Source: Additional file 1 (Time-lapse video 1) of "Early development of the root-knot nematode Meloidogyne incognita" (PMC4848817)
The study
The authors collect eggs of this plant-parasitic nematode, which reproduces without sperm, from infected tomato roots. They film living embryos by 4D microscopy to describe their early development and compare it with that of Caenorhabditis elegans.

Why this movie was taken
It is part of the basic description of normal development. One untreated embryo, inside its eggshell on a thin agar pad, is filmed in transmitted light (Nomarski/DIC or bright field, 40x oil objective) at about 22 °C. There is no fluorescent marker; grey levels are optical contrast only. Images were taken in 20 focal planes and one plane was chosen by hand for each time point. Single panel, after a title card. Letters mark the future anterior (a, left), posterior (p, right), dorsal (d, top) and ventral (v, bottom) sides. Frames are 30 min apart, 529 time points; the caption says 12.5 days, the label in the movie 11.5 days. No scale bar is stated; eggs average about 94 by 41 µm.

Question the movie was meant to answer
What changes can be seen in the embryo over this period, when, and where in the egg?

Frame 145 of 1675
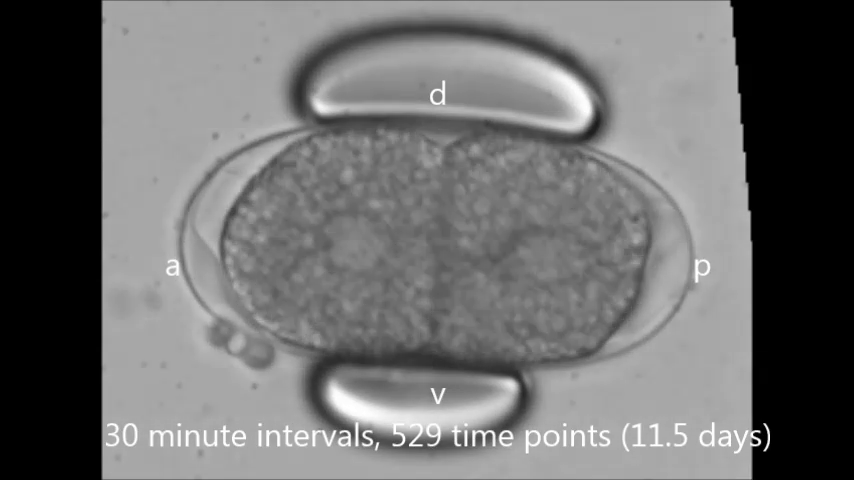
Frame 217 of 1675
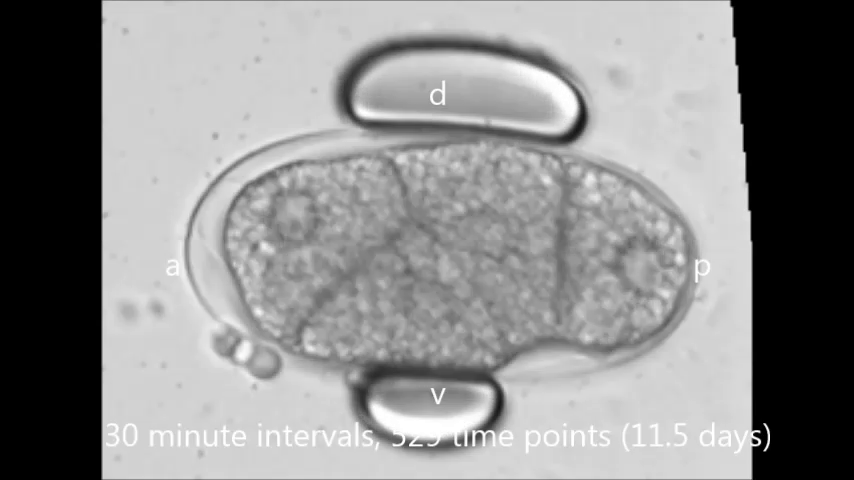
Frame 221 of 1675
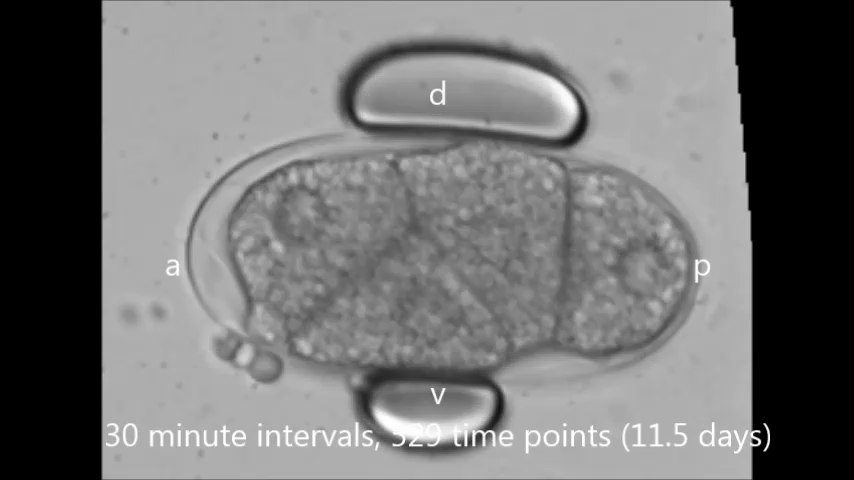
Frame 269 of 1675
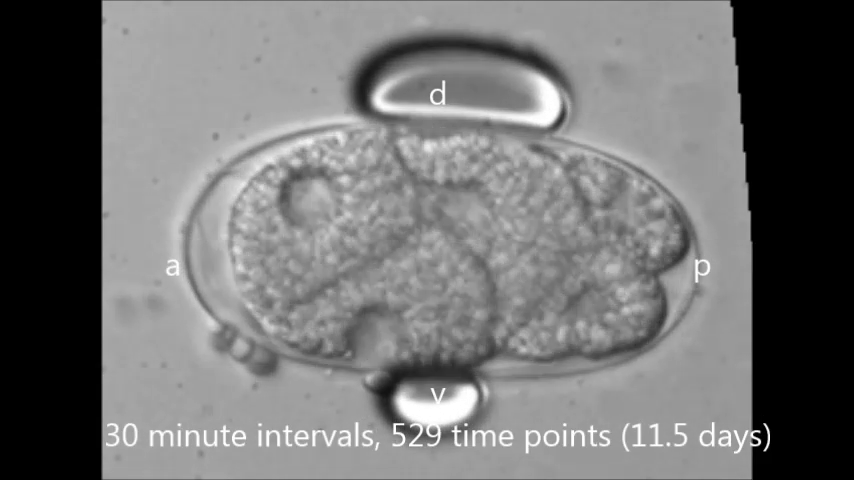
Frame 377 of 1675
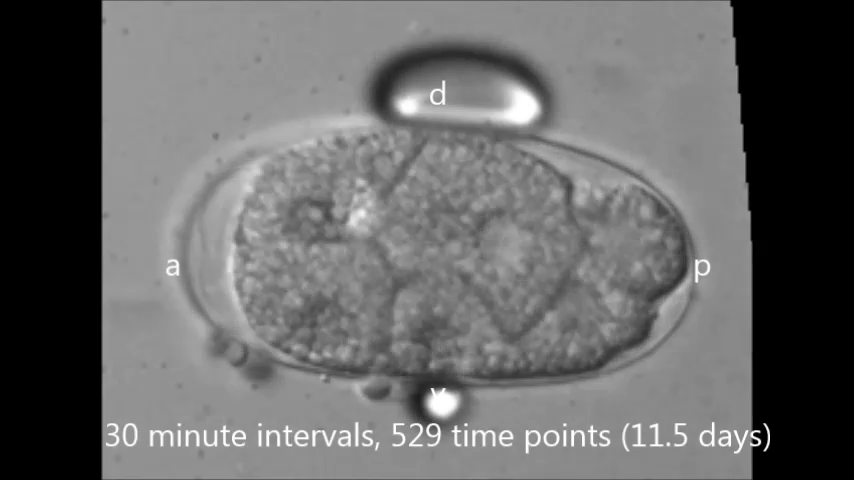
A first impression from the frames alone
The middle cells take the opposite dorsal-ventral positions to those expected from C. elegans. Frames: between 202 and 217-269 the second cell comes to lie on the labelled ventral side and the third on the labelled dorsal side, touching the anterior cell. Established: in C. elegans the anterior daughter of P1 (EMS) is ventral and the posterior AB daughter is dorsal. If the tracking and the authors' labels are both right, the AB-type cell is ventral here and the P1-derived cell dorsal. Inference: cell identities, inductive contacts or the way the dorsal-ventral axis is set may differ. The direction of the slide could also be random, with the axis defined later. The notes describe the slide but do not point out this inversion.

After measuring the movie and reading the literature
Early cells lie opposite to movie's back-belly labels
In the one root-knot nematode embryo that could be followed, the second cell slides to the side marked "belly" and the third to the side marked "back", opposite to the paper's own description, but the cell contacts look ordinary and the fixed labels probably do not apply at that early stage.

What is untested comes first. Whether the axis is really inverted needs the second cell and the gut precursor followed in 3D to the late fold. That cannot be done from one hand-picked plane, and my two attempts to detect a roll of the embryo did not find one.

The observation itself is right, in 1 of 1 embryo. P1 divides first (about frame 160), then AB (about 166-172), giving the row ABa, ABp, EMS, P2. ABp then wedges toward the side lettered v and EMS toward d, until EMS touches ABa. This starts at about 178-184, before the reader's 202. By 244-271 the ABp nucleus is roughly half an egg width nearer v than the EMS nucleus (by eye). The E-type daughter is still in the d half at about 496.

The letters disagree with the paper. Its text sends ABp to the future dorsal side and puts the ABa-EMS contact ventrally; Fig. 6 agrees. Fig. 8f, captioned dorsal top, has the dividing EMS cell on top, like the movie. Fig. 2c is only a straight row. The paper mentions neither mismatch.

An inverted axis is not supported. The four cells have ordinary diamond contacts, and a diamond turned half-way about the long axis looks exactly like this. No changed neighbour is shown. These contacts matter for the axis in C. elegans.

The letters do fit the late embryo: the body indents and the tail folds on the v side from 1396 to 1522, and a ventral indentation opens elongation in all nematodes compared by Schulze and Schierenberg. If the E side is ventral, as the paper says, the embryo must have turned between. A roll inside the shell is therefore my leading guess, at about 50%. It is inferred. Evidence against it: several nuclei stay in plane over 550-670; the top-view look at 1030-1180 is not backed by a mirror-symmetry score, which was lower there (0.28-0.37) than in side view (0.46-0.53), although that score also rated the asymmetric four-cell stage highly and so has little power; and no turn is seen at 1336-1402.

Loose early labelling is about 35%, true inversion about 8%. The other movie shows one-cell embryos only. Among the figures the second cell is low in two and high in two.

The practical result is a caution: the d and v letters should not be used to name sides at the four-cell stage of this movie.

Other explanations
Rival 1: letters placed loosely or wrongly for early stages, without a roll explaining them (about 35%). For: Fig. 8f is captioned dorsal top with EMS at metaphase, yet the metaphase cell is the top middle one, contrary to the paper's text. Against: in the movie the letters do match the late fold.
Rival 2: true inversion, ABp's side becoming ventral with no roll (about 8%). For: no roll was detected. Against: the paper's text and Fig. 6 put ABp dorsal, and it says E cells enter from the ventral side, whereas here the E-type cell is at d at about 496.
Rival 3: the direction of the slide in the picture is arbitrary, and the axis is named afterwards from ABp. This is compatible with the main explanation and rival 1. For: second cell low in 2 and high in 2 figures. Against: too few images, and rotation of pictures by the authors is unknown.
Rival 4: cells misidentified (under 5%). Against: both divisions and membranes are visible from 154 to 271.

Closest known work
Nearest: PMC4848817 (source, opened). Same: the slide and the diamond; Fig. 8f has the same geometry. Differs: text says ABp goes dorsal; the mismatch with the movie letters and Fig. 8f is not discussed.
PMC3195109 (opened, passages): places M. incognita in a tandem (I-type) cleavage pattern; in one described species the four cells settle in two alternative rhomboids with different contacts (n = 2 each); some species set the d-v axis by later cell sorting; all begin elongation with a ventral indentation. Here the contacts are the ordinary diamond.
PMC5769634 (opened, passages): four-cell packing depends partly on shell shape; ABp-P2 and EMS-P2 contacts matter for the d-v axis in C. elegans. Same diamond; does not address labels or rolling.
PMC5648466 (abstract only, not opened): axis peculiarities of Diploscapter coronatus.
Left as new: only the unremarked mismatch between the letters and the early cells in 1 embryo.

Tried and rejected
(1) Shift tracking of three strips against debris, frames 97-1500: net shifts mostly like the debris drift; insensitive to a mid-plane roll; no positive control; shows no roll and excludes none. (2) Mirror-symmetry score over time, to test the apparent top view at 1030-1180: not higher than in side view, so it went against the visual impression. The asymmetric four-cell stage scored 0.43-0.55, so the score also fails to pick out a case known to be asymmetric. (3) Close viewing at 823-970, 1180-1339 and 1336-1402 for a turn: none obvious. One plane jump at 1342. (4) Following bright nuclei over 550-670: several stay in plane, against a large roll then. (5) Tracking E into the gut: lost in granules after about frame 520. (6) Other movie as replicate: one-cell only. (7) Searches for embryo rolling: nothing decisive found.

